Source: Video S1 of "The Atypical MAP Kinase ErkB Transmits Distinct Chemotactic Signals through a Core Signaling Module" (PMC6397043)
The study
The authors use phosphoproteomics to find proteins whose phosphorylation changes when Dictyostelium discoideum amoebae meet a chemoattractant (cAMP or folate), and use knockout mutants to test what the kinase ErkB does in signalling, cell movement and chemotaxis.

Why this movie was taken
It compares the actin cytoskeleton of living cells with and without ErkB. Left panel: wild type (strain Ax2). Right panel: erkB-, a knockout of the erkB gene in Ax2. The cells are undifferentiated (not starved into development), were grown with bacteria, washed, and left to settle on a coverglass; they move randomly, with no chemoattractant gradient described. The grey signal is Lifeact:mCherry, which labels F-actin (brighter means more reporter signal). Each frame is a maximum intensity projection of a confocal z-stack with slices 370 nm apart, so heights in the cell are merged. 2 frames per min (30 s apart) for 15 min; no clock is printed. Scale bars 10 µm.

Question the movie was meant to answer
How do F-actin structures, cell shape and movement compare between wild-type and erkB- cells over time?

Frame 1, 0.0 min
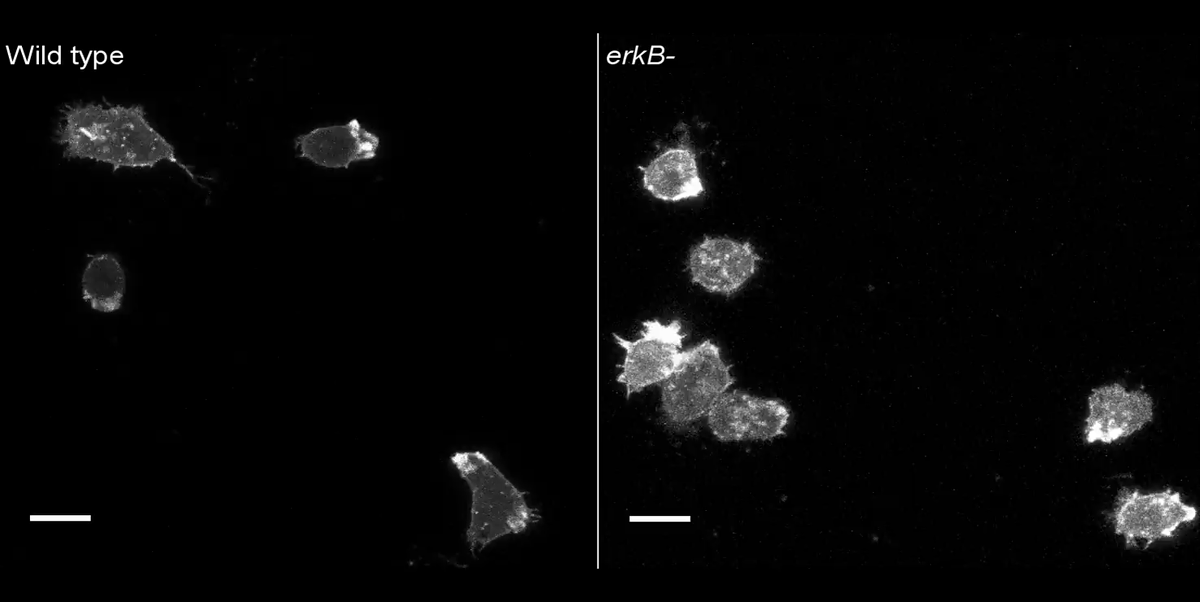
These vegetative Dictyostelium amoebae crawl by remodelling F-actin. It is known from other work that Ras, PI3K and Rac activity triggers the Arp2/3 complex to build branched actin in pseudopods and macropinocytic cups, while cortical actin and myosin II hold the rest of the surface in and retract the rear. With no gradient described, fronts should arise spontaneously and compete, so the comparison asks whether ErkB helps restrain or organise this activity.

Three of the four wild-type cells already confine most of their F-actin to small regions. Two compact cells each carry Lifeact signal mainly at one end, over a dim body, and the wedge-shaped cell has a strong patch at one end and a weaker one at another, perhaps competing fronts. The fourth, broad cell has no bright front: short spikes, a bright rod and many puncta lie over its wide part, and it tapers to a point trailing thin threads, probably retraction fibres at its rear.

The seven erkB- cells are mostly rounder, with short spikes and speckled F-actin across the body. They are not without polarity: several have intense patches, and one of the clustered cells extends a large, ragged, actin-rich protrusion plus spikes on other sides. Their higher overall signal could reflect more F-actin, but reporter expression could also differ, so distribution is the safer comparison. One frame cannot show movement or how long these structures last.

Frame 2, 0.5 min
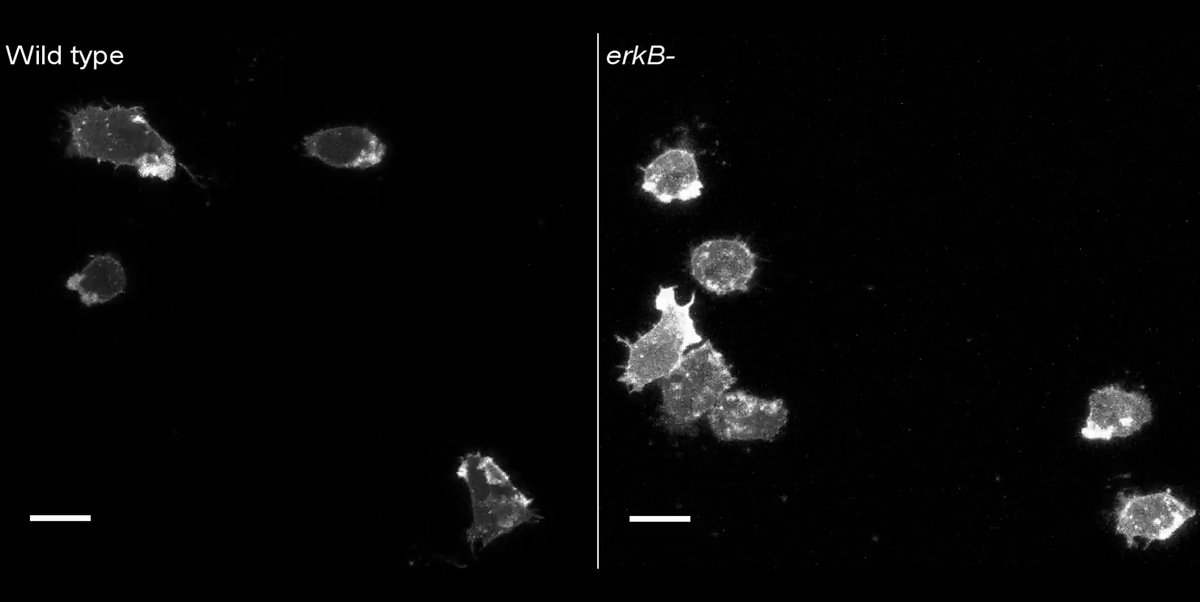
Wild-type cells are switching fronts within 30 s, taking down F-actin at one site and building it at another. The broad cell has grown a dense, ruffled protrusion beside its tapered, thread-bearing end, so my reading of that end as a settled rear now looks doubtful. One compact cell has moved its F-actin from its end to new knobs on the adjacent side, while the other has shrunk its bright front. In the wedge-shaped cell the strong patch has resolved into an edge patch and a ring, possibly a macropinocytic cup, though a projection cannot show its depth.

The clustered erkB- cell has pushed its ragged protrusion about 6 µm farther, into a broad, two-horned, F-actin-filled sheet, so losing ErkB does not block vigorous actin-driven extension. Probably Arp2/3-driven assembly is spreading there. The uppermost mutant has widened its patch along one edge, but most other erkB- cells stay rounded and nearly in place. One interval cannot show whether their fronts last longer.

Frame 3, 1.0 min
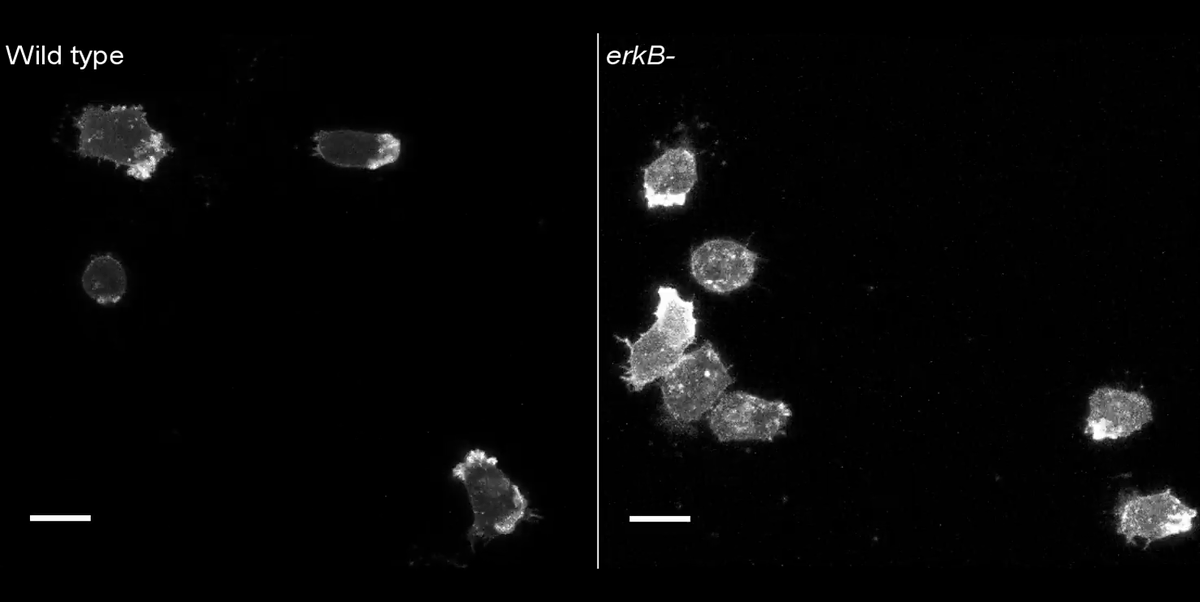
Wild-type cells are now either committing to one front or abandoning one. The upper compact cell, whose front had shrunk, has rebuilt it as an F-actin cap across the same end and elongated; its spiky rear has followed by about 2 µm, so front extension and rear retraction are coupled, probably with myosin II pulling in the back. The broad cell has spread F-actin onto its tapered end, lost the trailing threads and drawn in its opposite edge, which confirms that the taper was not a settled rear. The other compact cell has withdrawn its knobs and rounded up, leaving one small patch, while the wedge-shaped cell replaces its ring with two separate active edges.

The clustered erkB- cell has merged its two-horned sheet into one blunt lobe, dimmer inside and brightest at its margin, without advancing farther. The uppermost and lowest mutants also concentrate F-actin at one end, but their bodies barely move. They can therefore polarise actin; whether they translate it into movement less well needs more time.

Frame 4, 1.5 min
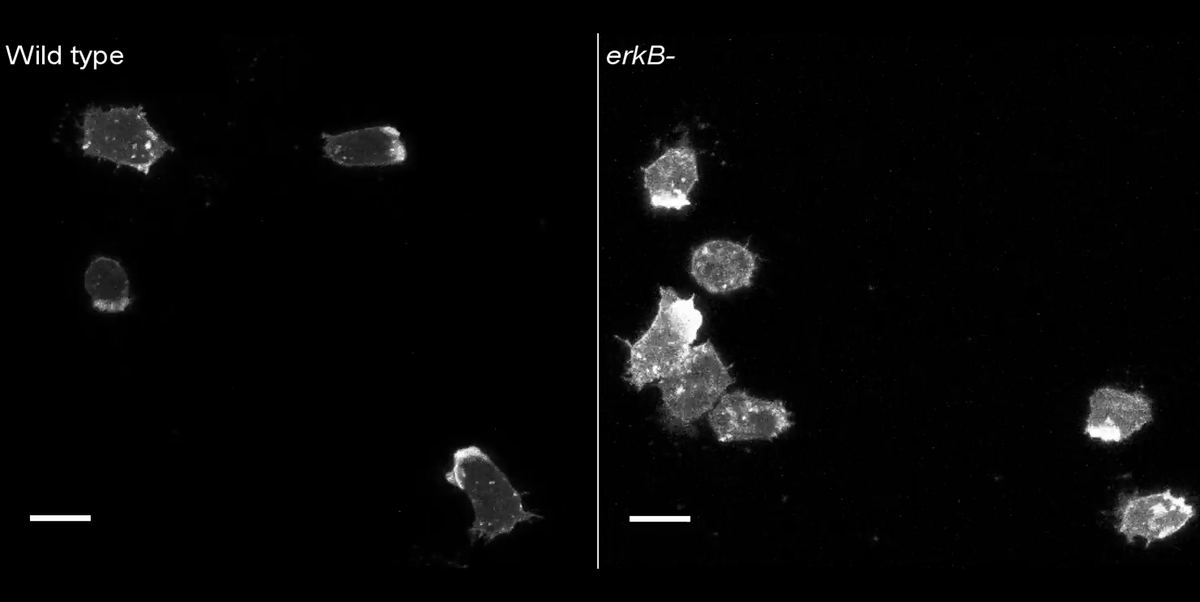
Wild-type cells are resolving competition between fronts. The wedge-shaped cell has shut down its side edge and kept the opposite end, where separate F-actin knobs have become one continuous crescent and the body has elongated behind it. The winning front may suppress its rival: in starved Dictyostelium, an extending pseudopod strongly inhibits a second one through the cortical actin and myosin (PMC7725310), though this movie reports neither. The rounded compact cell has built a new front from its remaining small patch and begun to elongate. The upper compact cell keeps its cap, and its rear advances about another 1.5 µm. The broad cell has dismantled most of its ruffle, leaving puncta and a small patch at the edge, while its opposite side draws in by about 1 µm, so retraction continues as the front is lost.

The clustered erkB- cell has cleared F-actin from its lobe's tip and packed it into a dense, bulging sheet on one flank, so its fronts can also relocate within 30 s. The uppermost mutant, in contrast, holds its patch at the same end with almost no displacement, hinting at weaker coupling between actin assembly and translocation.

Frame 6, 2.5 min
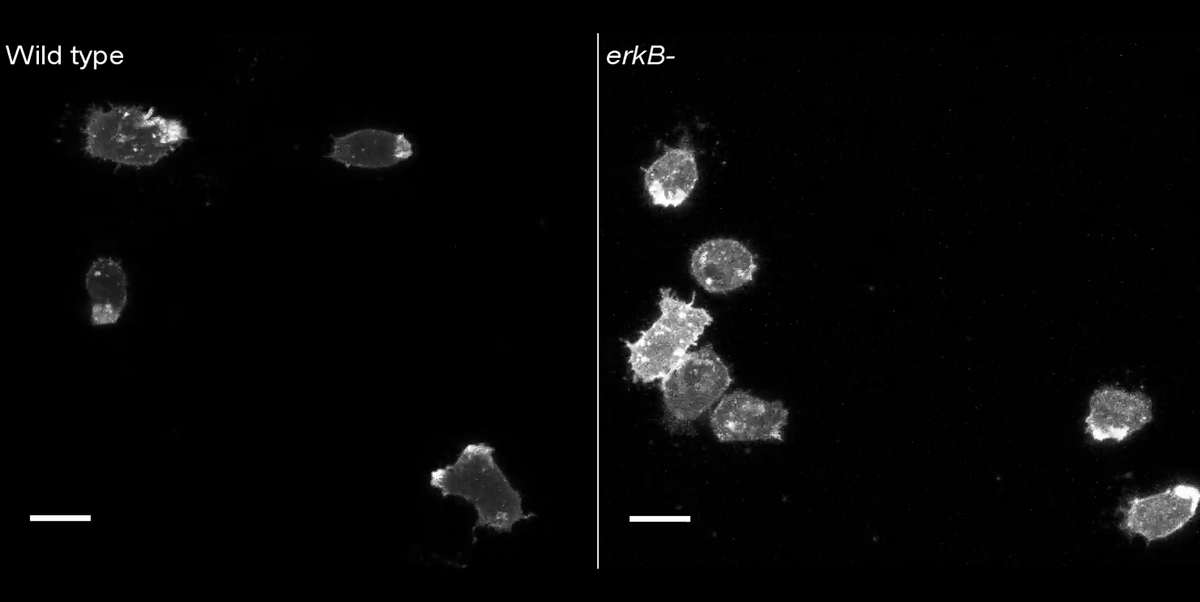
Wild-type cells are renewing their fronts, largely at the ends already active. The broad cell has rebuilt its lost front within a minute: F-actin first lined the edge of its pointed end, then thickened into a dense ruffle as that tip advanced about 2 µm. The lower compact cell's front veered sideways, then returned as a dense block. The upper one narrows its cap but keeps creeping forward, rear included. The wedge-shaped cell's crescent has split into two separate, shrinking tips with a concave edge between them, so its competition was only briefly resolved; probably assembly stopped in the middle and survived at the flanks.

The clustered erkB- cell has withdrawn its bulge over the minute, leaving no dominant front and a modest, fairly even F-actin outline around its spiky periphery. This could be weaker front restriction or simply the cortex between two fronts. The lowest mutant does the opposite, consolidating scattered patches into one cap and elongating, so ErkB is not essential for choosing one front, although the field edge clips this cell's front. The uppermost still holds its patch without moving.

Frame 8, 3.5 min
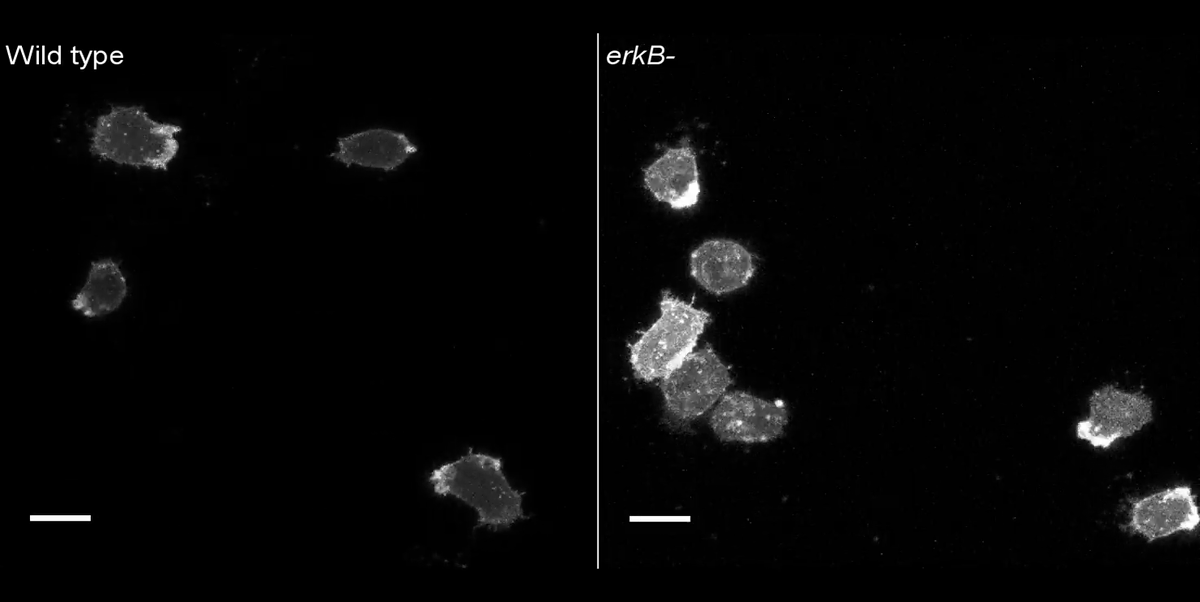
The erkB- cells are gathering F-actin into dense, local fronts. The clustered cell keeps a faint outline around most of its periphery, but a thick band about 1.5 times brighter than its body now lies against its neighbour, so it can still concentrate F-actin locally, although cell overlap in the projection could add to that signal. The uppermost mutant finally shifts its patch around the edge and compacts it into a bulge. The mutant just above the lowest one turns a marginal patch into a lobe about 2 µm long, yet both cell bodies hardly move. The lowest mutant spreads its cap along the front, which the field edge clips, and draws its rear in by about 1 µm, so rear retraction can work without ErkB.

Wild-type cells keep remodelling smaller fronts. The wedge-shaped cell pushes out the concave edge between its two tips, probably rejoining them. The broad cell's ruffle opens into a two-pronged, concave front, perhaps a macropinocytic cup seen from the side. The upper compact cell creeps on with only a small actin tip, while the lower one swings its front sideways.

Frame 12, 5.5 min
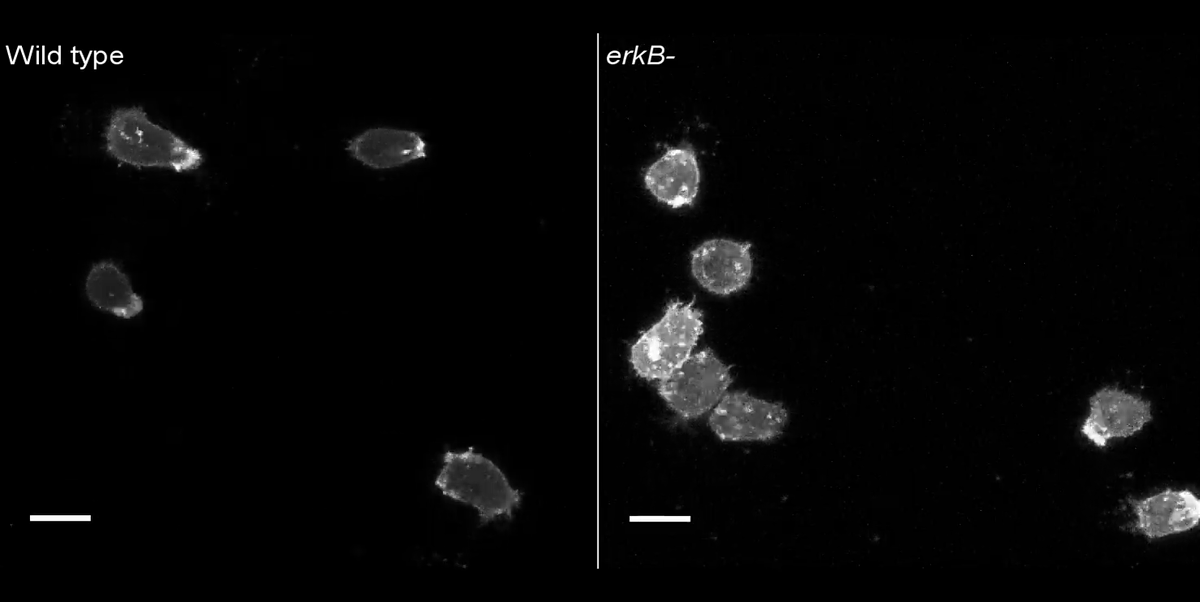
Wild-type cells are now turning brief F-actin fronts into net movement. The broad cell closes its two-pronged front within 30 s, narrows it to a spike, then widens it into a blunt, actin-rich tip. Its tip advances about 4 µm and its rear about 2 µm, so the cell stretches. Bright F-actin spots and a short rod reappear over its body once the concave front has gone. They may be actin on newly internalised macropinosomes, but I saw no cup close, and the cell carried a similar rod and spots at the start with no front. Ventral actin patches fit as well; axenic strains such as Ax2 form basal actin waves, especially in early starvation (PMC5154761). The lower compact cell lets one front shrink and builds another on the opposite side of the same end, while the upper one creeps about 2 µm with its rear following. The wedge-shaped cell reduces its front to a thin rim but draws its rear in by about 1 µm.

The erkB- cells still remodel actin largely in place. The uppermost withdraws its bulge, and the clustered cell loses its band but gains a large patch over its body. The cell with the lobe holds it for two minutes without advancing, so a persistent front alone is not enough; adhesion or contractile coupling may be limiting. The lowest mutant shifts its rear about 1 µm, with its front at the field edge.

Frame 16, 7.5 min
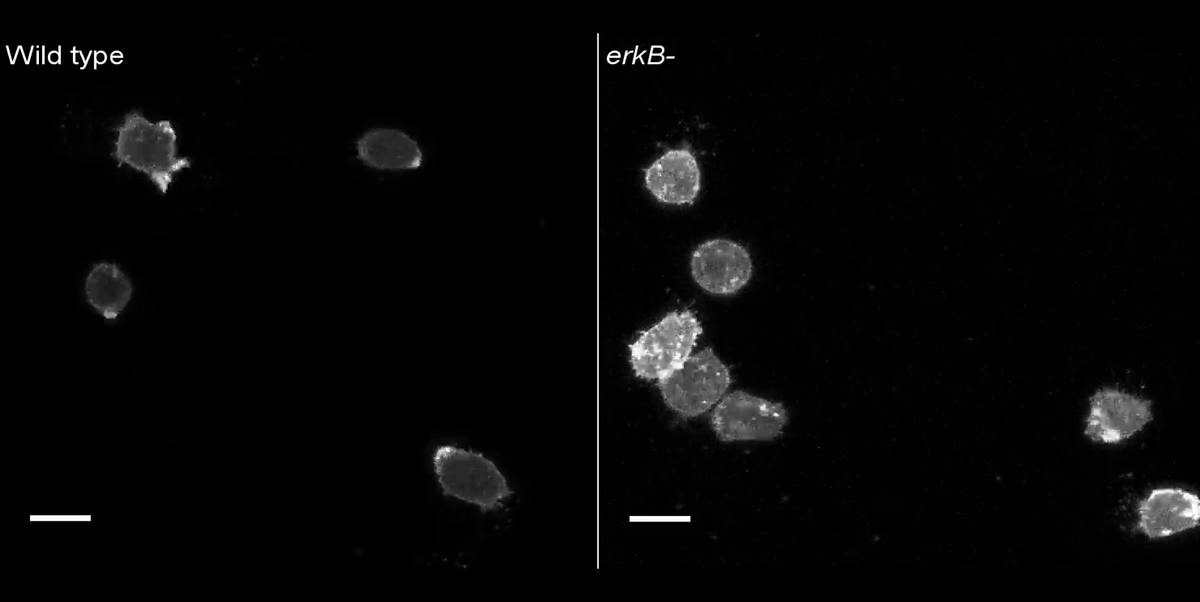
Wild-type rears keep advancing while the fronts come and go. The wedge-shaped cell settles its competition: F-actin gathers at one end, swells into a dense knob about 3 µm long within a minute, then shrinks to a cap, while the opposite end loses its ruffle and draws in by about 2 µm. The knob may have been a macropinocytic cup, but its opening is not resolved. The broad cell loses its advancing tip by 6.5 min and rounds up, then builds several separate protrusions around the same side, so its earlier stretch was not a lasting commitment, yet its rear still gains almost 2 µm. Retraction therefore does not need a front that survives, and probably draws on cortical contraction. The upper compact cell advances its tip slightly, then draws it back by about 1.5 µm while its rear also moves in, so it shortens; the lower one rounds up, keeping one small knob.

The erkB- cells also dismantle fronts. The uppermost mutant rebuilds a dense patch at its usual end by 6.0 min, then breaks it into scattered spots, and the long-held lobe sinks back into a patch within the cell outline. Both bodies stay nearly in place, which suggests that assembly and disassembly continue without ErkB, but rarely become displacement.

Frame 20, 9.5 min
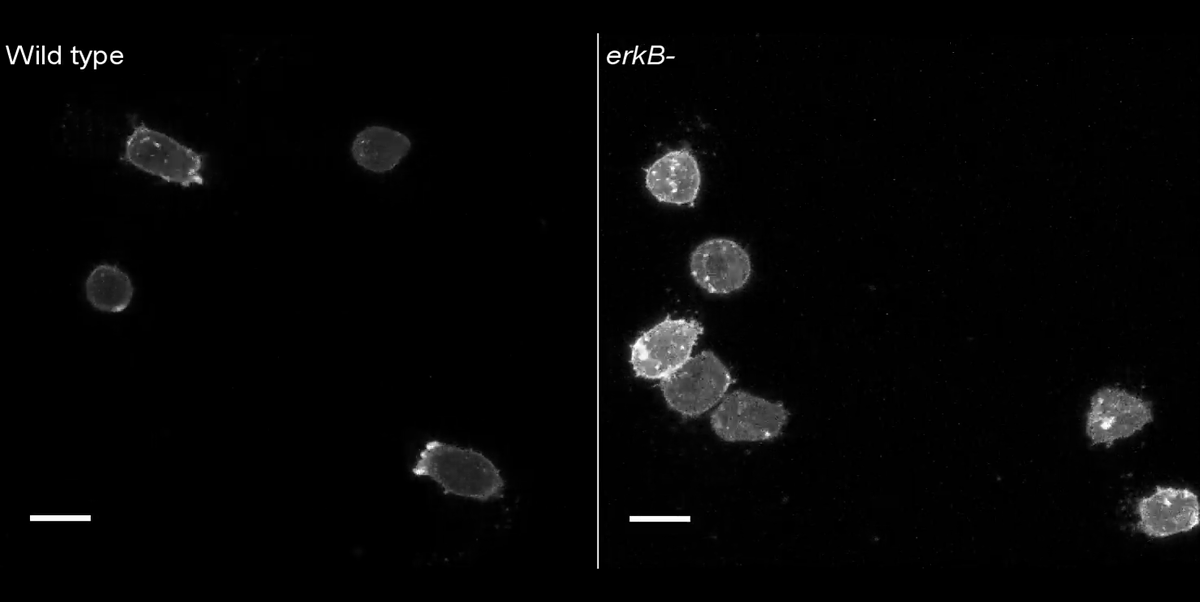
Wild-type cells with repeated fronts at one end are gaining ground, while cells that lose their front stall or fall back. The wedge-shaped cell swells its cap into a knob with a dimmer interior, possibly a macropinocytic cup, spreads it into a crescent, shrinks it to a small tip at 9.0 min, then restarts as two separate tips. Through these changes its front advances 2–2.5 µm and its rear about 1.5 µm. The broad cell resolves its competing protrusions into one dense ruffle by 9.0 min, which shrinks as the elongated body fills its place and the rear follows by nearly 2 µm. The upper compact cell makes two last small knobs at 8.5 min, loses them and draws its former front in by about 2 µm, becoming rounder and shifting backwards. The lower one rounds up too, then starts a small new patch after about 1.5 min, consistent with spontaneous front initiation.

The erkB- cells still assemble actin vigorously. The mutant above the lowest builds another lobe, shifts it along its edge, then withdraws it, and the lowest breaks its front into scattered spots. None moves appreciably, so the stronger contrast is in productive protrusion, probably through adhesion or front–rear coupling, rather than polymerisation itself.

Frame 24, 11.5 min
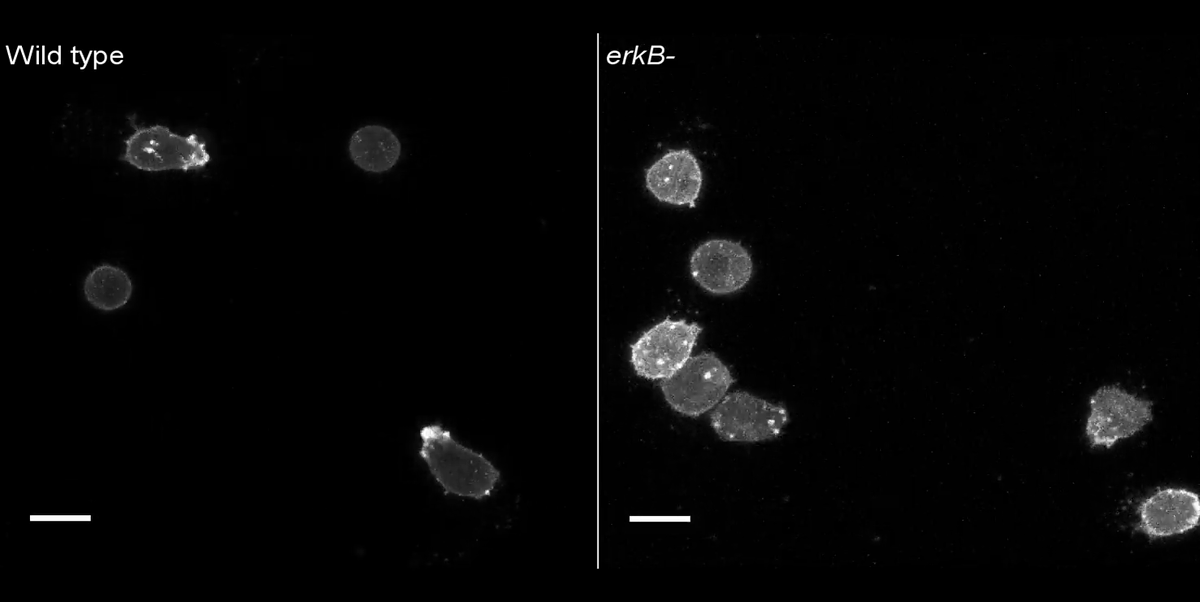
Wild-type cells are dismantling and restarting fronts faster than they can move on them. The wedge-shaped cell merges its two tips into a crescent, loses nearly all its F-actin and draws that end in by about 1 µm by 10.5 min. It then extends a narrow protrusion from one corner of the same end, which swells into a dense knob and turns the cell. The end probably stays primed after assembly stops. The broad cell also loses its ruffle, then raises two rival protrusions; within 30 s the side one is gone and the end one thickens. As the ruffle goes, bright spots multiply over its body, covering about a quarter of it at 10.5–11.0 min and changing arrangement between frames. They could be internalised macropinosomes or ventral actin patches. The upper compact cell completes its rounding by drawing its former front in by another 1.5 µm; the lower one stays round, and its new patch proves abortive.

Among erkB- cells, the one above the lowest builds, shrinks, rebuilds and loses another corner lobe. The lowest spreads F-actin around its rim, and the others mostly exchange spots in place. The broad cell's rear stays put and the wedge-shaped cell's gains only about 1 µm, so this interval weakens the contrast in displacement.

